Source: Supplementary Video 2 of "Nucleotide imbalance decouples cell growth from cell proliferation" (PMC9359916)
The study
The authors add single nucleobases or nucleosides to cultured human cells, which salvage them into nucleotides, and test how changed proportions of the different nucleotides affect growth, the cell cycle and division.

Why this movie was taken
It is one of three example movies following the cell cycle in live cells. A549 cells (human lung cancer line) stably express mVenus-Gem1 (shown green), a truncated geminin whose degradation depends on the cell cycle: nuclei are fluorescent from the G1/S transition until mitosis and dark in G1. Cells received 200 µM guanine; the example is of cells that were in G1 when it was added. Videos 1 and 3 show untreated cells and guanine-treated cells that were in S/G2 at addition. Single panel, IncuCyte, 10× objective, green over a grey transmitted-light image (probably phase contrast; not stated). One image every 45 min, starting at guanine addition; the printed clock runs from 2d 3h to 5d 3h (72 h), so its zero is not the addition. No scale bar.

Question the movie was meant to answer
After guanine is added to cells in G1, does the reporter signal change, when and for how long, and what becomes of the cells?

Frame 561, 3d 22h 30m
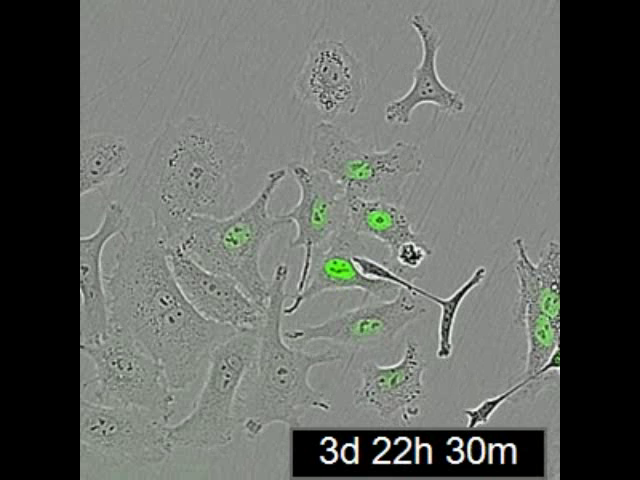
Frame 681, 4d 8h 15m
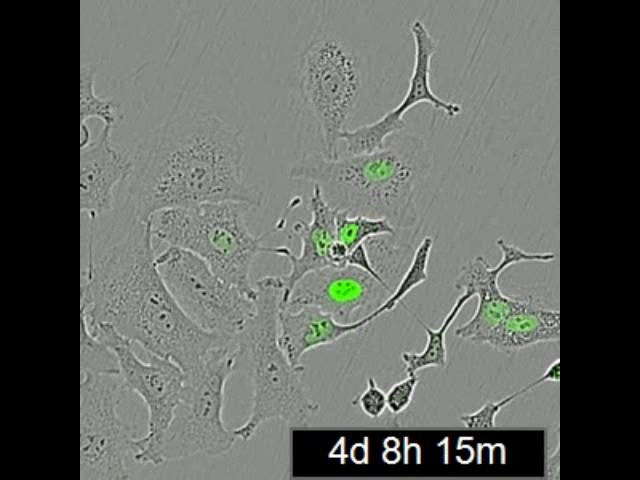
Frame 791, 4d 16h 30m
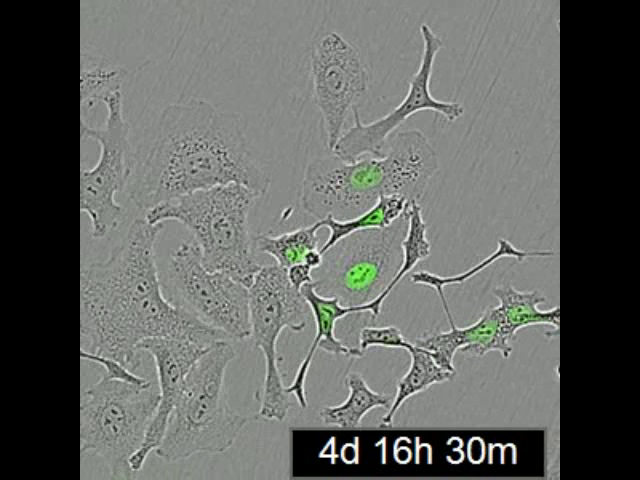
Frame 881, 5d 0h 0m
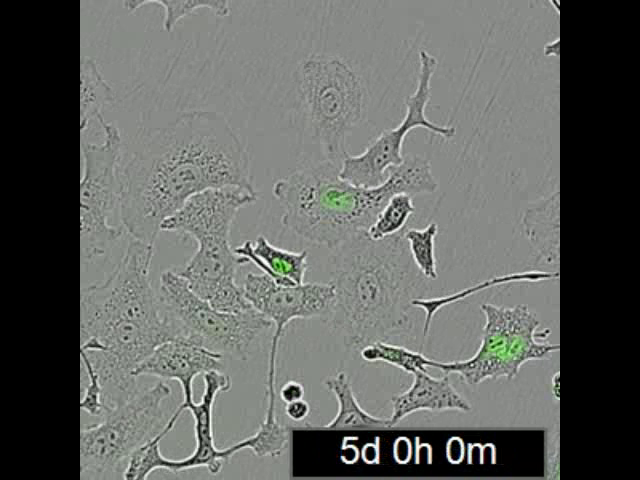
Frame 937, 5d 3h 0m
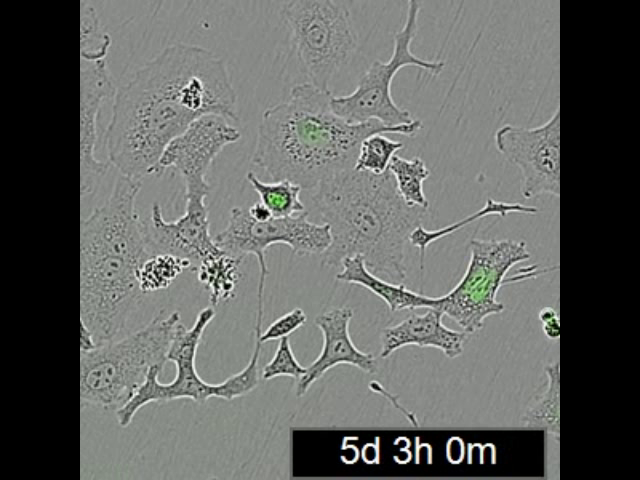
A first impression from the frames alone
Stalled cells change state within a shared late window despite staggered onsets. Seen: after a long quiet period, many changes fall between about 4d 6h 45m and 5d 3h. One delayed cell divides, the forked cell gains faint mVenus, the island and central cells lose theirs, a contracted cell goes dark, a second delayed cell divides and the uppermost positive cell starts to dim. Inference: onsets were spread over more than a day, so a common release points to something shared, such as guanine being consumed or cleared, or slow adaptation of purine synthesis. Whether a cell divides or exits may then depend on its state at release.

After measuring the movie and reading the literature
Guanine-stalled cells leave S/G2 late, but not together
Five of eight tracked lung cancer cells stalled by excess guanine divide or lose their S/G2 marker in the last 20 hours of a three-day movie, but this is mostly what a long, variable stall cut off by the end of recording would give, so a shared release is possible but not shown.

Cells given guanine in G1 enter S phase and stay lit by mVenus-Gem1 for days. The first reader saw many change state near the end and inferred a common release. 

The listed events are mostly real. Five of eight tracked cells leave the lit state between 52 and 69 h: two divide and three lose mVenus with no division seen. The clearest is the central nucleus, brightest in the field, which goes dark within a few hours while neighbours in the same images stay bright. Two of eight stay lit and one only dims at the end, around a stage jump. The forked cell's gain is near threshold.

The framing is weaker. The window is 20 h wide and closes because the movie ends. Earlier time was not quiet: one cell divided at about 16.5 h, and another went dark without mitosis at about 22-28 h, relit and later divided. Seven of eight cells first lit within 3-16 h. Without the one late cell, exits scatter as much as onsets (6.5 versus 5.7 h), and own-duration and shared-clock models fit equally. Own-clock simulations put every exit after 52 h in 14-18% of runs. A stall near the paper's mean of about 59 h is enough for most cells.

Evidence on the other side is real but small. Three of five late-lighting cells went dark within 30 h, against none of seven early ones; with all cells a shared clock fits better (P = 0.02, or 0.004 with Video 3). The relighting cell, if restarted at 29 h, points the same way. But the test is post hoc, four of the five late cells are daughters in one field, two of those four stay lit, and fits were not rerun for small clock errors. The untreated movie shows no late window.

The cause is untested. Guanine running out is disfavoured: cell number stays flat to 144 h in guanine, and recovery after washout takes about a week. Falling p-Chk1 at 72-96 h leaves adaptation open, but completion or death would look the same. A plate jump at 42 h, common to all movies, is another possible shared cause.

The paper reports the long, variable S/G2, rare divisions and later senescence, but I found no plot of exits against time since addition and no fate category for mVenus loss without mitosis. Variable, delayed exit from G2 is known after DNA damage. I judge this an ordinary slow S/G2 with truncation, leaving a small, testable hint of a shared clock.

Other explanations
1. A shared time-dependent change, such as slow metabolic or checkpoint adaptation (about 25%). For: the fits above; p-Chk1 peaks at 48 h and falls by 72-96 h in 200 µM guanine (Fig. 5b, ED Fig. 6b). Against: 5 of 12 cells across both guanine movies (D, G, H, V3, V4) had not exited by the end apart from D's dimming, and exits spread over at least 15 h. The p-Chk1 fall could also reflect completion or death.

2. Guanine consumed or cleared (at most 5%). Against: cell number stays flat to 144 h in 200 µM guanine (Fig. 4d); after washout on day 4 numbers rise only after about a week (Fig. 5i). Medium guanine was not found in the passages read.

3. Shared plate handling (about 5%). All three movies jump about 40-50 px at 42 h and 60-77 px at about 70.5 h. No medium change is described. The 42 h jump coincides with lighting of V3 and V4 and precedes the first late exit by about 10 h.

4. Imaging artefact: excluded for B by lit neighbours; not excluded for D (dims around the 70.5 h jump) or the forked cell (near threshold).

5. Cell sickness: E contracts before darkening, so it may be dying. B stays flat and attached.

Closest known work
Nearest opened: PMC9359916 (source), same cells and treatment: long, variable S/G2, rare division, senescence in a subset. Left as new: exits against time since addition, and mVenus loss without mitosis as a fate; neither is established here.

PMC5418196 (passages opened): after DNA damage single cells exit from G2 after a variable delay set by cell-cycle position at damage; S-phase cells first progress slowly to G2. Same kind of late exit; differs in trigger and reporter (cyclin B1).

Abstracts only: PMC12316910, G2 damage causes mitosis bypass; PMC4977570, FUCCI isolation of senescent cells after doxorubicin; PMC5007458, late-G2 damage leads to senescence. Triggers differ.

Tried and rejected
- Bleaching, focus or colour scaling as the cause of B's loss: rejected.
- Linking without registration broke at stage jumps; redone.
- K's apparent loss at 32 h is tracking failure near the edge; not counted.
- F's automatic trace is a wrong link from about 52 to 65 h; its division was read from images, its onset set at about 5 h by hand.
- Spearman onset versus exit, both guanine movies: rho 0.13, P 0.79, n = 7. It shows no tie of exit to own onset, which is against the own-clock reading, but has little power.
- A's signal also dips at about 20-28 h, when its neighbour F goes dark, while B and D do not; unexplained.
- NOT RUN: fits with corrected clock times, with F's onset at 29 h, without A, or with one cell per Video 3 family. 
- Searches found no report of a shared release from guanine stall; they were limited.

